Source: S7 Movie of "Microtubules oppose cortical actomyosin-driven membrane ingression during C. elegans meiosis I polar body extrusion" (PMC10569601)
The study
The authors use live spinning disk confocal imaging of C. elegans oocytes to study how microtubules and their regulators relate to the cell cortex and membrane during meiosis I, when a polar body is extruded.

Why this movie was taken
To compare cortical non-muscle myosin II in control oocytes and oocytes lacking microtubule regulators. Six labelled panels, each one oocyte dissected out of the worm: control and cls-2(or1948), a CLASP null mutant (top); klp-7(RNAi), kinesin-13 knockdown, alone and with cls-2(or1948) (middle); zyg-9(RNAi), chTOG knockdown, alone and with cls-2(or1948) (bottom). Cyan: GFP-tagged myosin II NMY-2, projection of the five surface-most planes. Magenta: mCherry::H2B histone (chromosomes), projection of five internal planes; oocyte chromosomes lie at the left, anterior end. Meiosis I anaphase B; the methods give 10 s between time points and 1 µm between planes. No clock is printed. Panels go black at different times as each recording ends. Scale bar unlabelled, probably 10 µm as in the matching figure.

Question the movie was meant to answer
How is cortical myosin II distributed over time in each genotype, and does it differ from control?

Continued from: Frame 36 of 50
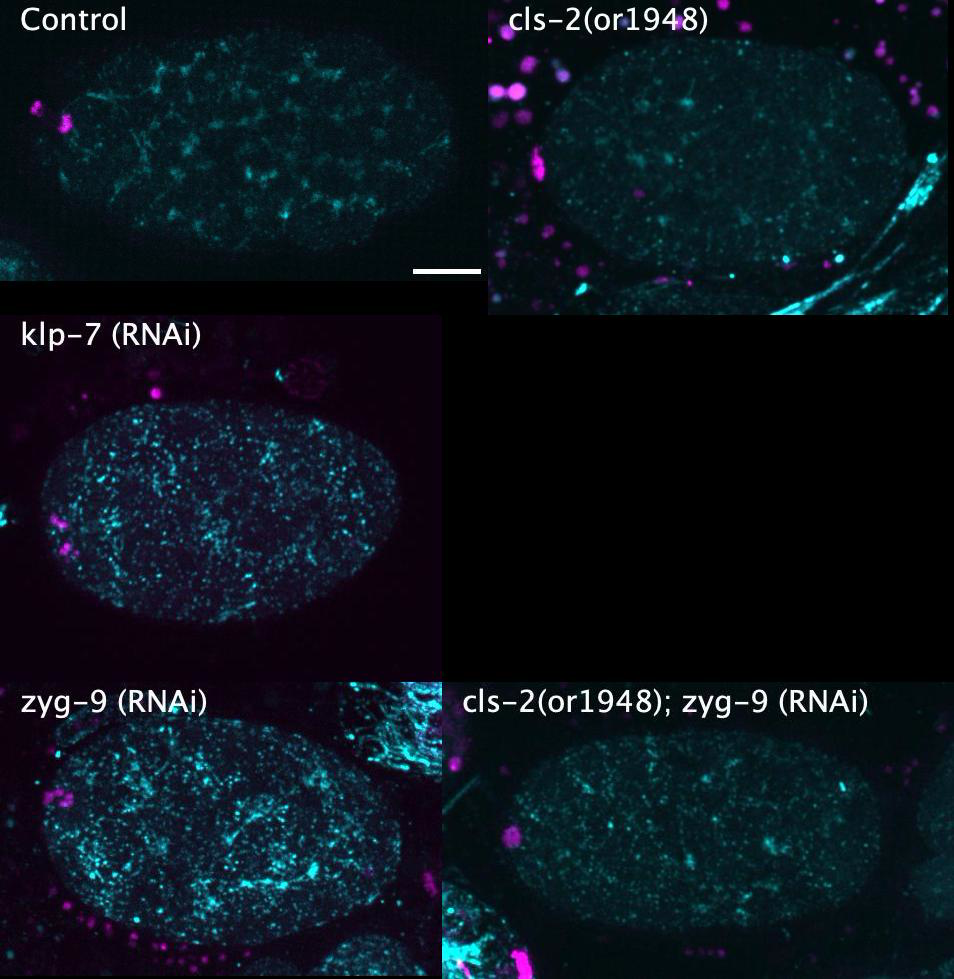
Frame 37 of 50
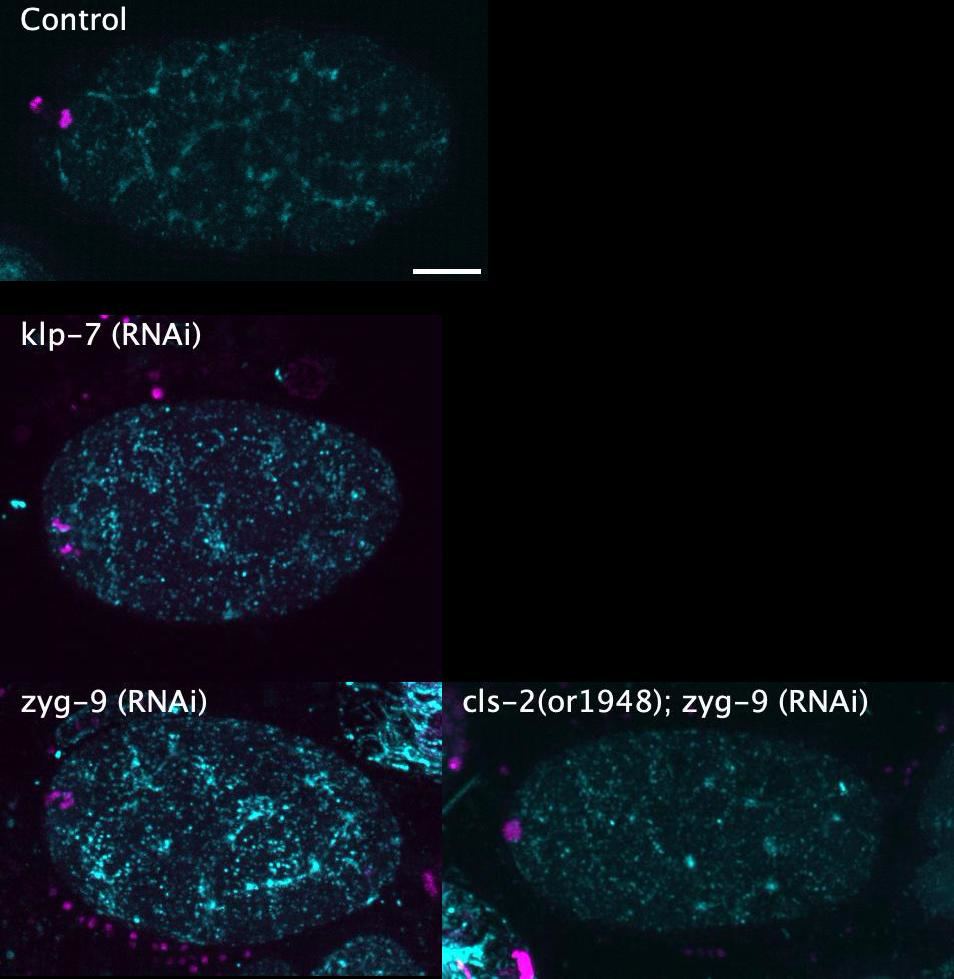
The control cortex is still assembling contractile structures. Within 10 s, some of its separate NMY-2 patches give way to longer, thin strands, one running obliquely across the middle and another along the posterior flank. Filaments are probably aligning or being drawn together along shared actin bundles, though new recruitment would look the same. These strands are finer than the early mutant bands and do not run across the oocyte. The control chromosome sets stay well apart.

The three mutants still being recorded keep a mostly punctate cortex. In klp-7(RNAi), the short posterior strands shrink further and the outline stays smooth, so its small clusters are not rebuilding bands. In zyg-9(RNAi), the posterior clumps and one short strand persist, so this regrouping outlasts a single time point, but no furrow forms. The cls-2; zyg-9 oocyte barely changes.

The cls-2 recording ends, with its myosin last seen sparse and dim, and only one chromosome mass resolved.

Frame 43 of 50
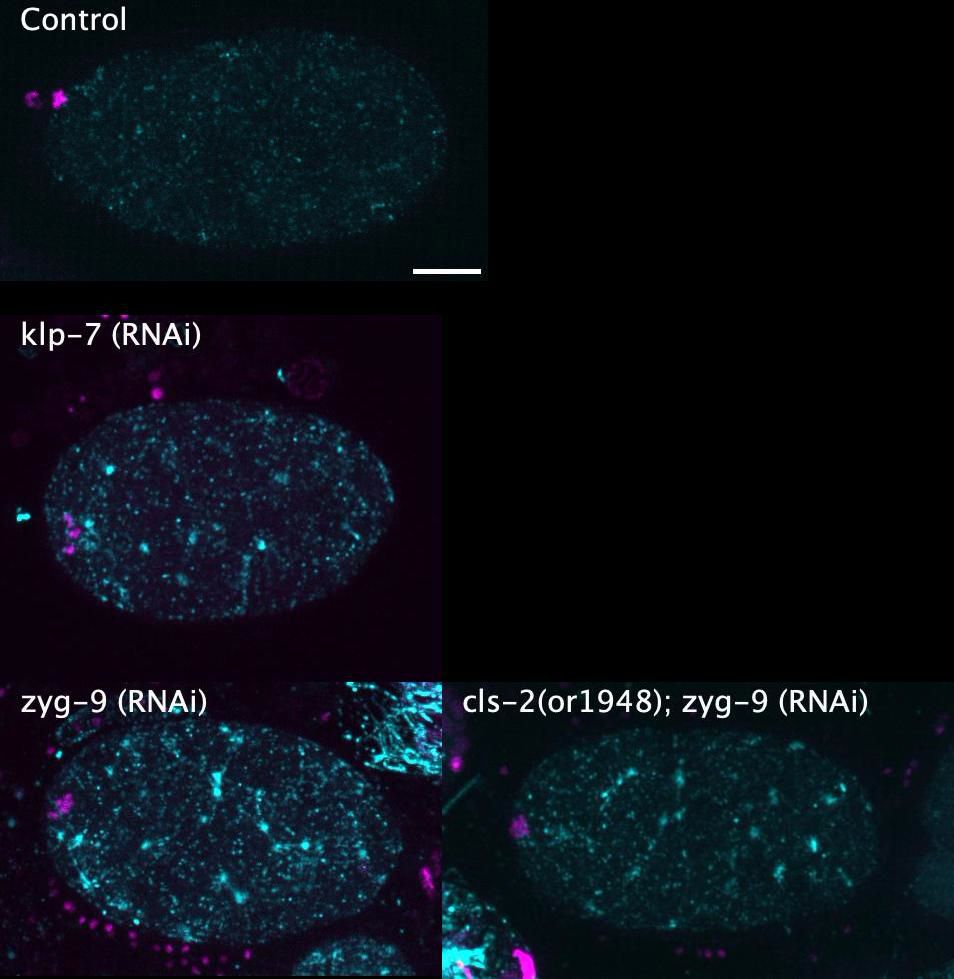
Control contractility now completes its decline. Over about 30 s its remaining NMY-2 patches and strands dissolve into fine, dim puncta, and its outline smooths to an ellipse as cortical tension probably falls. Cortical NMY-2 patches are known to dissipate late in anaphase, when global furrowing ends, in control and cls-2 oocytes alike (PMC7571700). Most mutants here went through a similar sequence earlier, so shutdown itself does not distinguish the genotypes, and its timing may reflect different starting stages. The outer control chromosome set is still beyond the main cortex, so its probable polar body has stayed extruded, though the membrane is unlabelled.

The mutants instead gather residual myosin into sparse foci. In zyg-9(RNAi), diffuse clusters condense over about a minute into compact spots and short bars, as local actomyosin contraction would do, and its two chromosome masses have come together. The cls-2; zyg-9 oocyte builds foci and transient oblique strands, so its cortex is not fully quiescent. This might be late pulsatile activity, but the outlines stay smooth.

In klp-7(RNAi), a faint paired line reappears across one flank, perhaps a shallow fold. Its two chromosome sets become one loose cluster inside the oocyte, so the earlier bulge probably failed as a polar body.

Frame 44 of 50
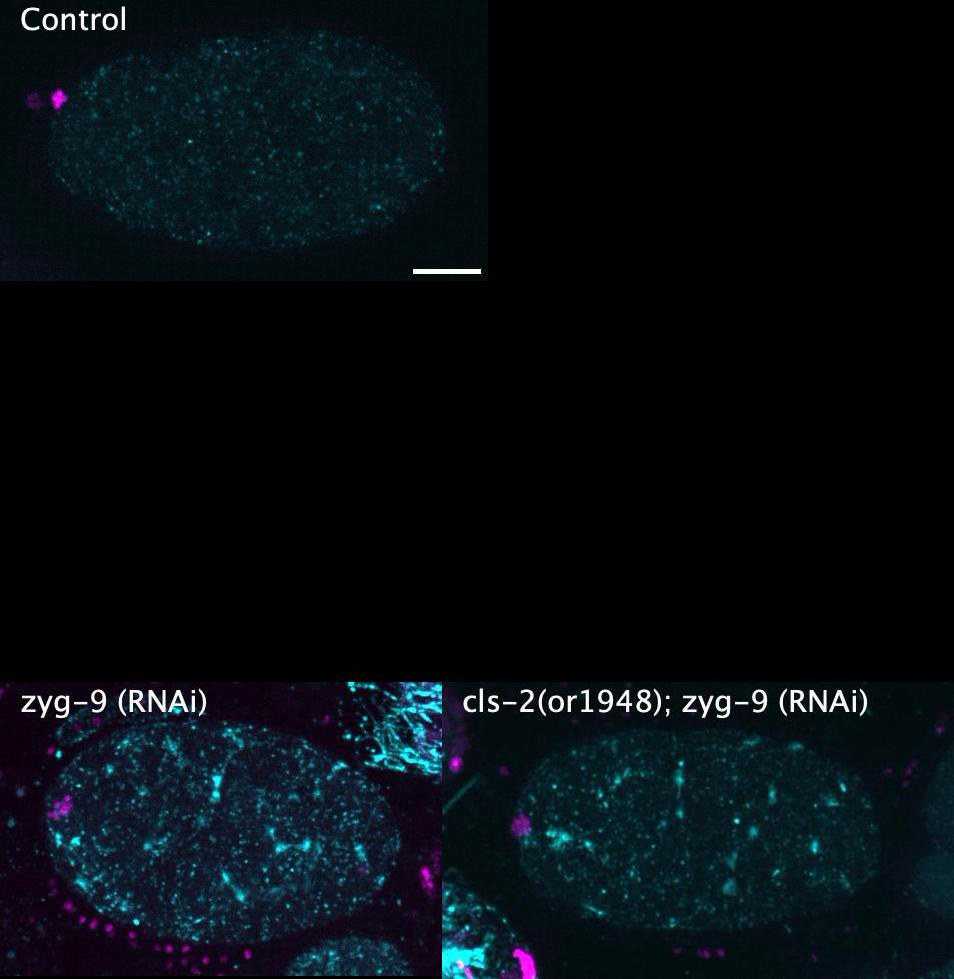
The control cortex completes its shutdown while the two zyg-9-depleted oocytes keep making local myosin assemblies. In control, the last short strands, including those beside the chromosomes, give way within 10 s to nearly uniform fine NMY-2 puncta. Its outer chromosome set dims while the inner one stays bright, probably because the presumptive polar body is drifting out of focus.

In zyg-9(RNAi), most foci hold their places but sprout thin strands and short bars, probably as contraction draws nearby actin and myosin toward them. The cls-2; zyg-9 oocyte loses an oblique anterior strand as a new NMY-2 cluster appears close to its single chromosome mass. Assembly in one place during loss in another argues against a simple focus shift and supports late pulsatile activity. The cluster has no ring shape, and neither outline indents.

The klp-7(RNAi) recording ends, last seen with a smooth outline, sparse foci and its chromosomes still inside, so later extrusion cannot be assessed.

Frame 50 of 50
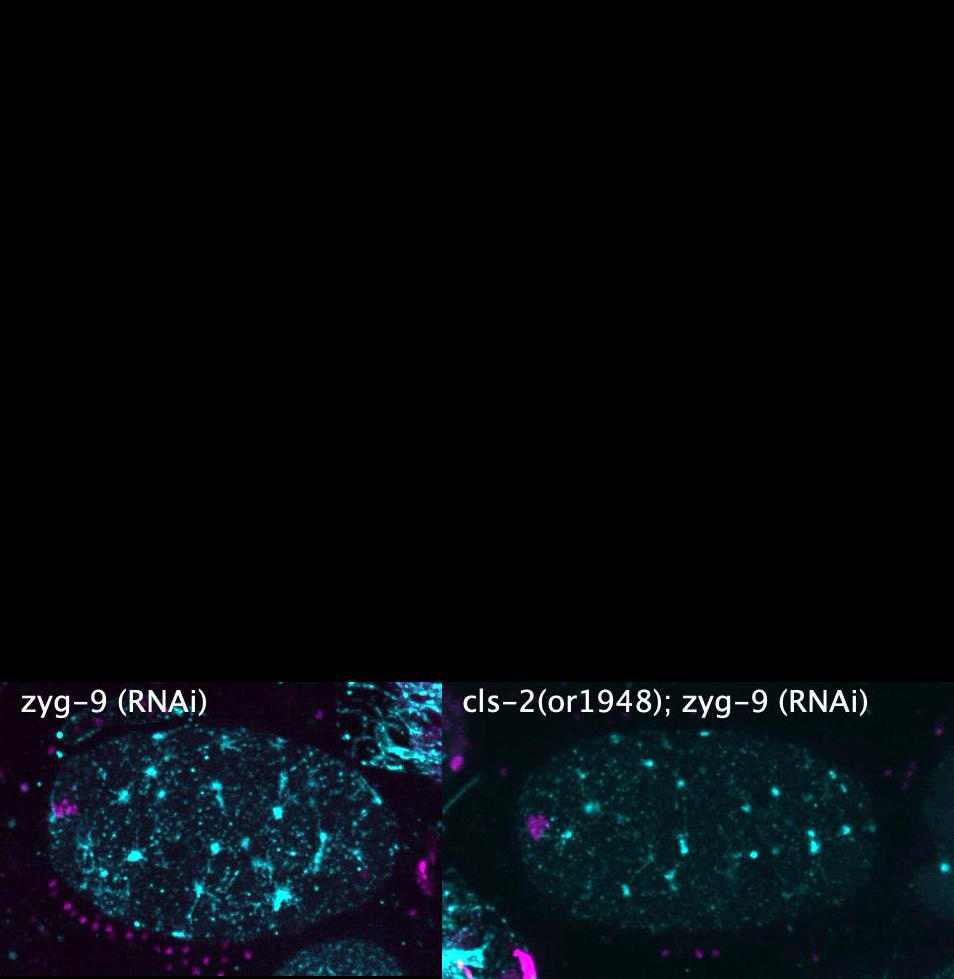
The zyg-9-depleted oocytes now draw their remaining NMY-2 into compact, separated foci. Over about a minute, zyg-9(RNAi) turns loose clusters and bars into bright spots with thin strands radiating from some, as expected if each focus pulls in nearby actomyosin. In cls-2; zyg-9, the cluster beside the chromosomes brightens, holds for about 30 s, then shrinks without forming a ring, so it was probably another pulse. Both outlines stay smooth, so this contraction is local.

The control cortex stays finely punctate, with faint clusters regrouping just before its recording ends. Its inner chromosome set resolves into several bodies, and the cls-2; zyg-9 mass loosens and shifts inward; both probably reflect chromosomes individualising toward meiosis II. Only control kept a chromosome set outside its cortex; klp-7 formed a bulge that regressed, and no other mutant showed a resolved polar body.

Overall, control built fast-changing patches and short strands, while klp-7, zyg-9 and the double mutants formed long bands or coarse cables. With one oocyte per genotype and unmatched timing, this suggests, but cannot establish, altered cortical myosin organisation.

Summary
Each oocyte's cortex is an actomyosin sheet in which NMY-2 generates tension during anaphase, while a myosin ring normally pinches off a polar body. At 0 s, control held scattered patches and short strands, and cls-2 a more connected mesh. The klp-7, zyg-9 and double-mutant oocytes carried long transverse bands, which probably line furrows. The bands loosened over about one and a half to three minutes, breaking up or joining into branching cables (by 150 s in zyg-9). From about 300 to 340 s, myosin fell to sparse puncta in cls-2, klp-7 and cls-2; zyg-9 and to denser ones in zyg-9, and the klp-7 outline smoothed, as relaxing furrows would. Control faded gradually from about 220 s and was fully punctate by about 420 s, whereas cls-2; klp-7 was still angular and rich in foci when its recording ended at 340 s. Control separated its chromosomes by 150 s and left one set outside its cortex by about 210 s, where it stayed. The klp-7 oocyte pushed one set into a bulge that regressed by about 320 s; no other mutant showed a resolved polar body. By 490 s, both zyg-9-depleted oocytes had gathered myosin into compact foci.

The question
The movie answers this partly. Myosin covered the whole cortex in every genotype and changed from patches, bands or cables toward puncta, so broad recruitment and late disassembly look largely shared. Its organisation differed. Control never built long bands; klp-7, zyg-9 and both doubles did (frame 1), and cls-2 and zyg-9 formed coarse cables (frame 16). Control also rearranged its pattern faster over the first minute than the mutants, including cls-2. Frames 35 and 37 show punctate mutants beside a control that still had fading patches and strands; frame 50 shows late foci in zyg-9 and cls-2; zyg-9. However, there is one oocyte per genotype, starting stages may differ, focus shifts, and brightness cannot be compared. An earlier study with more oocytes found no difference between cls-2 and control in the cortical area covered by NMY-2 patches, despite excess furrowing in cls-2 (PMC7571700). The differences here may therefore reflect stage or individual variation as much as genotype.

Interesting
1. The early bands run across the long axis, roughly parallel. Cortical flow may align myosin circumferentially, as compression by flow aligns actin in the zygote (PMC5117871), or mounting may impose folds. I am confident of the orientation but not the cause. Imaging a membrane marker with NMY-2 in uncompressed oocytes, timed from anaphase onset, would separate these.

2. In klp-7(RNAi), the chromosome sets lay side by side along the cortex, curved myosin bars appeared between them, one set bulged outward, and then the bulge flattened and the sets merged inside. A misoriented spindle may have placed the ring between the sets, where it could not close stably. In the membrane movie from the same paper (S3), a klp-7 oocyte also sent a furrow between its two sets and then withdrew it. I am fairly confident of the bulge and its regression, but not of the cause, since no complete ring was resolved. Imaging tubulin, anillin and membrane in many oocytes would test it.

3. After their cables dispersed, both zyg-9-depleted oocytes regrouped myosin into foci with radiating strands, without furrowing. This may be renewed RhoA-driven pulsing, or passive coalescence of leftover filaments. I am moderately sure the foci are real. A RhoA activity sensor with faster imaging, in control oocytes followed equally late, could distinguish them.

